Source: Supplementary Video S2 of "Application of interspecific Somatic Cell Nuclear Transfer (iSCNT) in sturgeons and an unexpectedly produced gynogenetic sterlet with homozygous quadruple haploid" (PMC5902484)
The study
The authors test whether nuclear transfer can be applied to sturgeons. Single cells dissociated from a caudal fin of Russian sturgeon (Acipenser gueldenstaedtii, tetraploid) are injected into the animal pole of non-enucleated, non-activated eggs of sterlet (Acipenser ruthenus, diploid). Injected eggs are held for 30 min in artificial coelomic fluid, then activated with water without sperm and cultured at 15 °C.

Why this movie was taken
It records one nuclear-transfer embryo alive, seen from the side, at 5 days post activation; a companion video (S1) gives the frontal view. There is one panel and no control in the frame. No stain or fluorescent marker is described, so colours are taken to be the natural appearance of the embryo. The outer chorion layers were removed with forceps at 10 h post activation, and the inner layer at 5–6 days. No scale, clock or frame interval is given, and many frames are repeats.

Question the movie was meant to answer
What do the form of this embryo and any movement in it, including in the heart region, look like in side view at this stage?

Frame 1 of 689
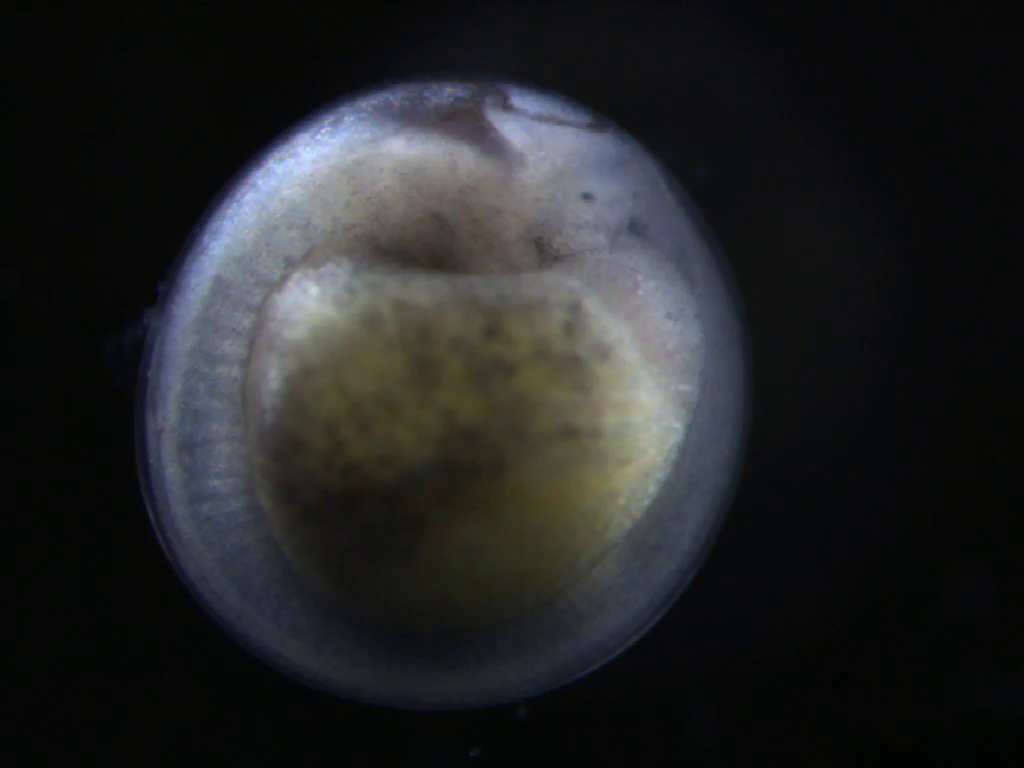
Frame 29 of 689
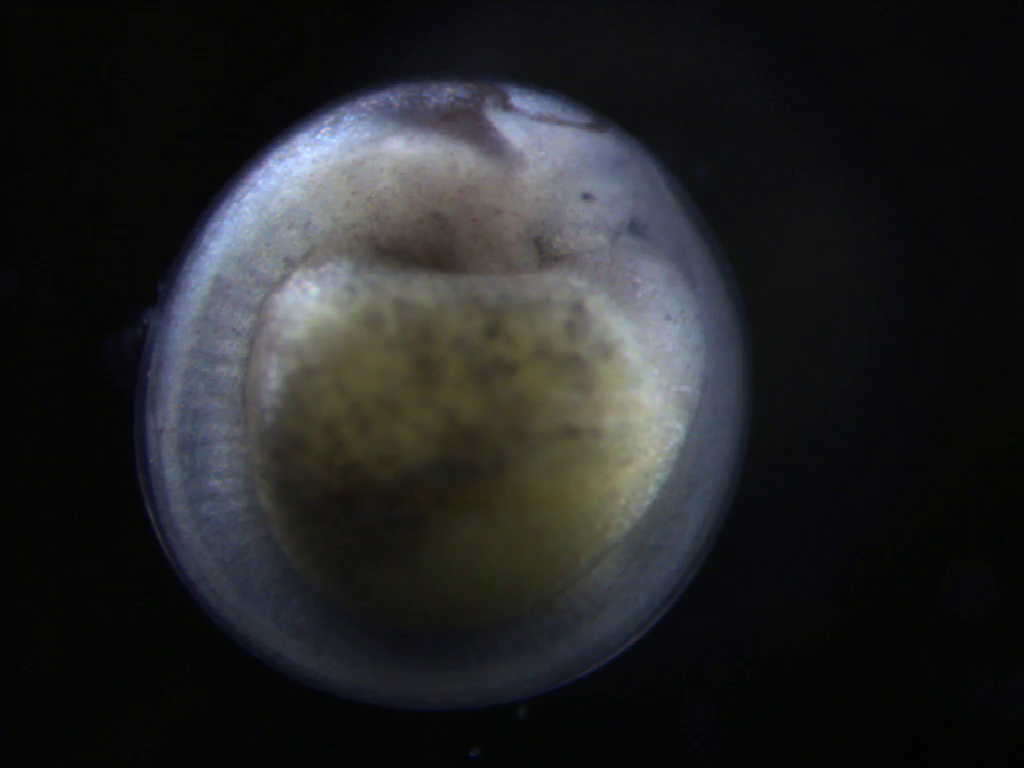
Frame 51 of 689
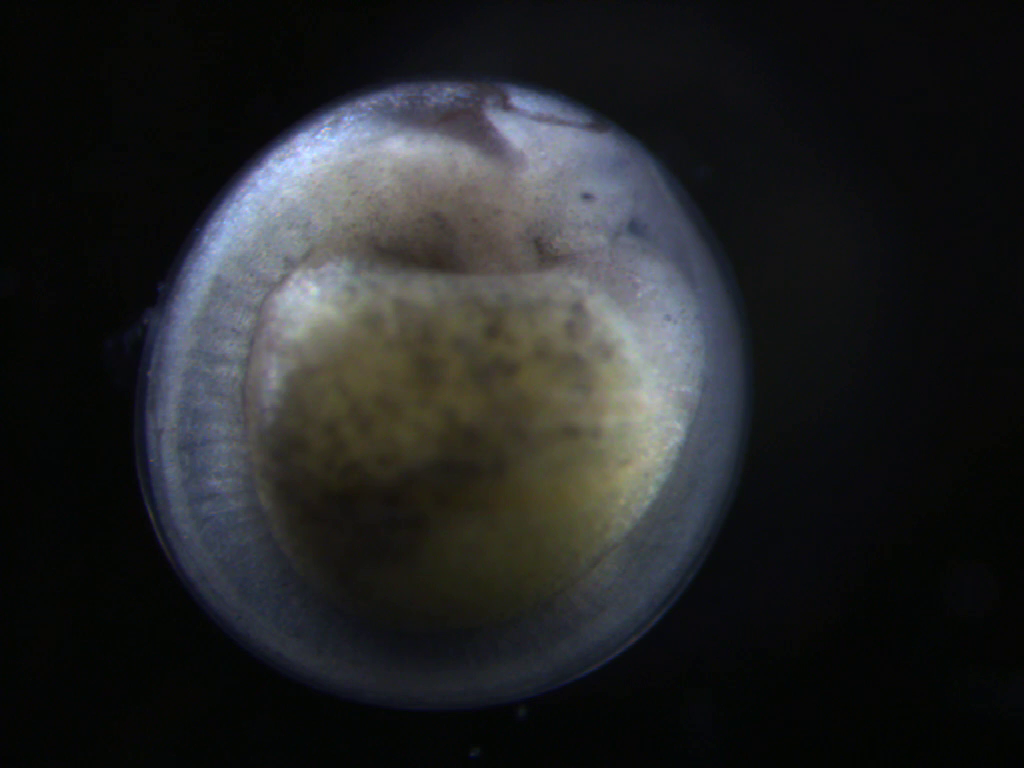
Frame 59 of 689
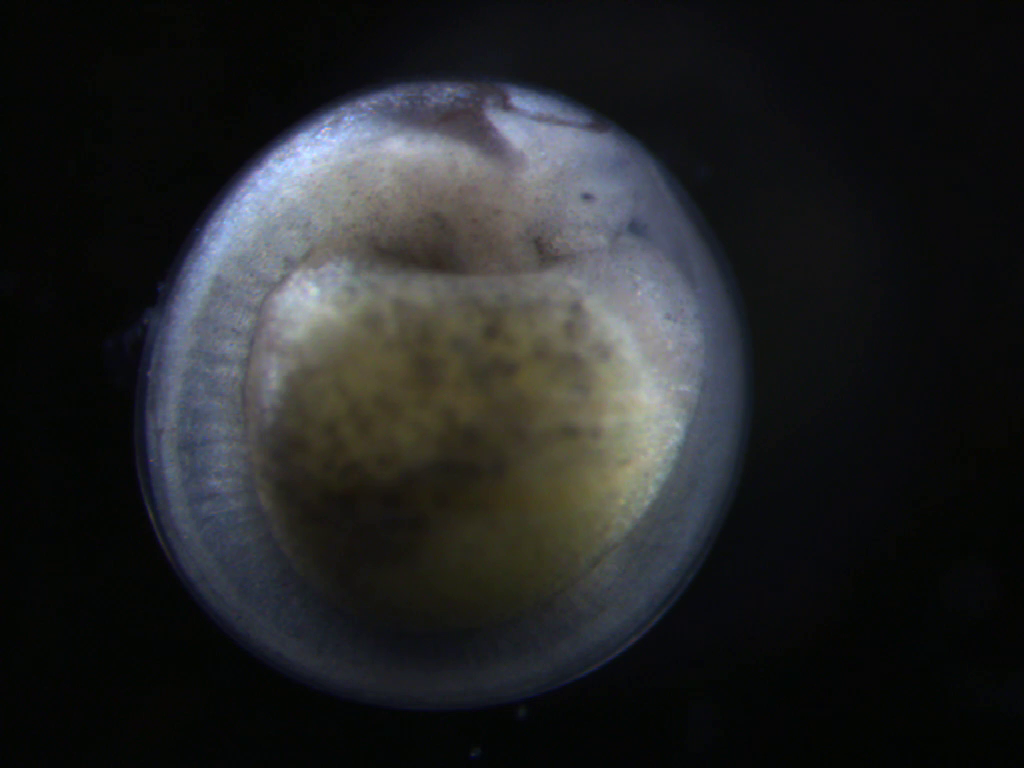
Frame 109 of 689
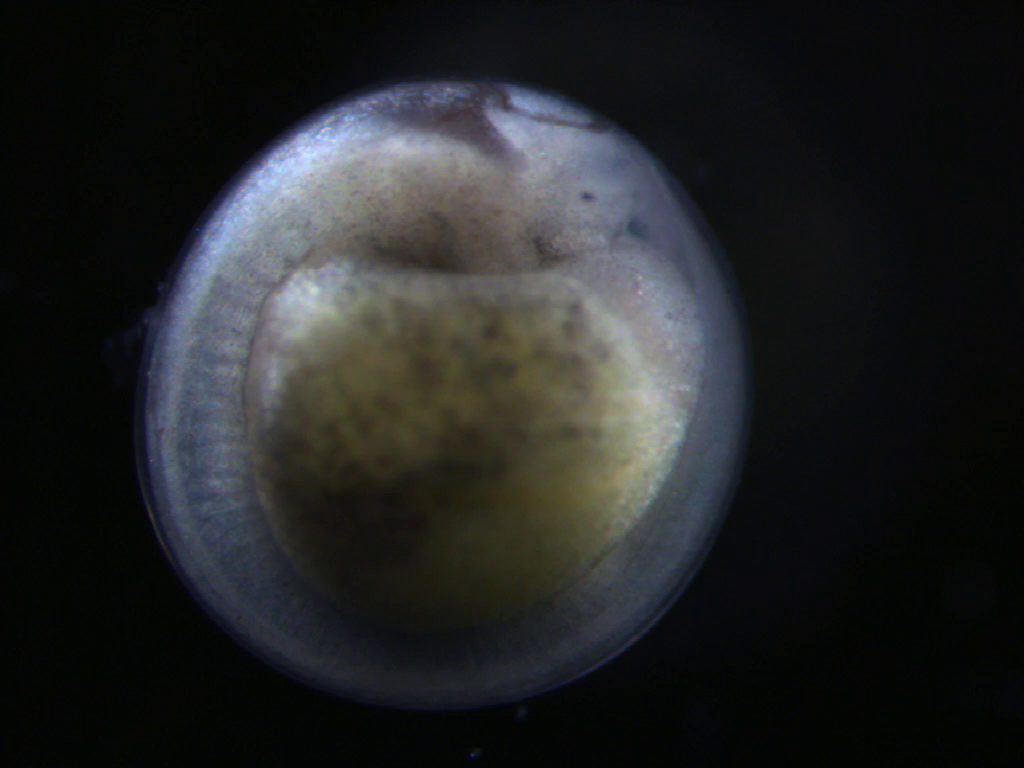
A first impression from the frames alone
An embryo made without sperm has a rhythmically moving heart region. Seen: three chamber forms (pale and full, low flush, flush up to the head) recur in the same order about every 88-90 frames, while eye spot, somites and body outline hold still. The cycle continues through a focus excursion at about frames 209-267, so it is not looped footage. Established: embryonic fish heart muscle excites itself before it is innervated. Inference: the egg was activated without sperm but produced differentiated, coordinated cardiac muscle. The movie cannot tell donor from egg genome.

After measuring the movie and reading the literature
Sperm-free sturgeon embryo has a beating, swollen heart
One sturgeon embryo from an egg that received no sperm has a swollen heart that beats regularly at five days; the authors had already reported this and traced the later larva's DNA to the egg alone.

Three things limit this result: one embryo, no filmed control, and no clock. Within those limits, the heart beats.

The movie is sparser than it looks. Its 689 frames contain about 23 different pictures, each held for 30 frames. The first reader's three forms are therefore about three snapshots per beat. The pale form is solid: the low part of the heart is least red in that picture in 7 of 7 full cycles, through the focus change, while eye and somites show no such order. The third form is not: redness just below the head peaks there in only 3 of 7 cycles, because the sampling slides slowly along the beat.

The rhythm belongs to the heart. In 12 steady pictures it carries 75% of the temporal variation there and 14-16% in eye, somites, head and background. The neighbouring yolk has 25%, most simply from being pushed. Displacement at this rhythm is 80% in the heart and 5-16% elsewhere in the body. The focus change disturbs the phase, and a single sine fits the whole movie only moderately (R2 0.68). The movie is not a loop, since the phase drifts and the focus change happens once.

S1, the same fish from another angle, shows the rhythm in 8 of 8 windows. It also helps with the beat rate, because it refreshes every 32.9 frames instead of 30. The slow beat, about 88 frames, agrees between movies within 2.3%; the nearest faster alias is off by 6.4-7.4%. The slow period is favoured, though a modest rate difference between recordings would undo this.

Heart muscle at work is an inference, though a safe one. That no sperm was added comes from the Methods. The movie cannot tell whose genome is used, as the reader said. The paper supplies most of that answer: the 28-day larva was reported tetraploid (peak slightly below the control), with sterlet-only DNA and one allele at 7 of 7 loci, 4 of them informative. The heart itself was not typed. Extender-injected eggs did not develop, 0 of 50.

The beating, swollen heart is in the video captions and Fig. 3B, and the egg-only origin is the paper's own conclusion. The same group later found more egg-only transplants, and gynogenetic sterlet larvae were already known. What is left is a beat period in file frames from one fish. The finding is real, ordinary and already reported.

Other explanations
1. Light, focus or vibration: under 2%. Eye, somites, back and lower body lack the rhythm in the same pictures; mean brightness stays within 36.4-36.7. Against me: the focus change does disturb the phase.
2. Loop, splice or codec keyframe: under 2%. A keyframe refresh occurs every 30 frames and in the main movie coincides with image changes; in S1 it does not, image changes coming every 32.9 frames. Phase drifts and the focus change happens once.
3. Whole-body twitching: under 2%. Patch displacement at this rhythm is 80% in the heart and 5-16% elsewhere.
4. A faster beat hidden by slow capture: about 20%. It fits either movie alone and needs only about a 7% rate difference between them, which a small temperature change could give.
5. Passive movement of fluid or yolk edge: about 2%. The yolk next to the heart carries 25% of its power at this rhythm, most simply because the heart pushes it.

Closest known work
PMC5902484 (opened), the source and nearest: same fish, same beating swollen heart, and egg-only origin by genotype. What is left is only a beat period in file frames.
PMC6639416 (opened by keyword): same group; two of five Russian sturgeon and all three beluga multi-donor transplants carried only the sterlet recipient genome, and zebrafish and medaka precedents are cited; no heart text found.
PMC5509846 (opened by keyword): gynogenetic sterlet larvae, including tetraploids, from eggs activated with irradiated sperm; no heart text found.
PMC7792610 (opened by keyword): sterlet embryos; no match for heart.
PMC7005164 (not opened, abstract only): automated heartbeat counting in medaka and zebrafish.

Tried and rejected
Loop, keyframe artefact, whole-body motion, focus and brightness as source of the cycle. Faster aliases: disfavoured, not excluded. Three fixed colour forms: kept for the pale form (7 of 7), not for the third (3 of 7). Searches for sturgeon embryo heart rate and for hearts of haploid or cloned fish gave no direct comparison. Frame rate could not be recovered.

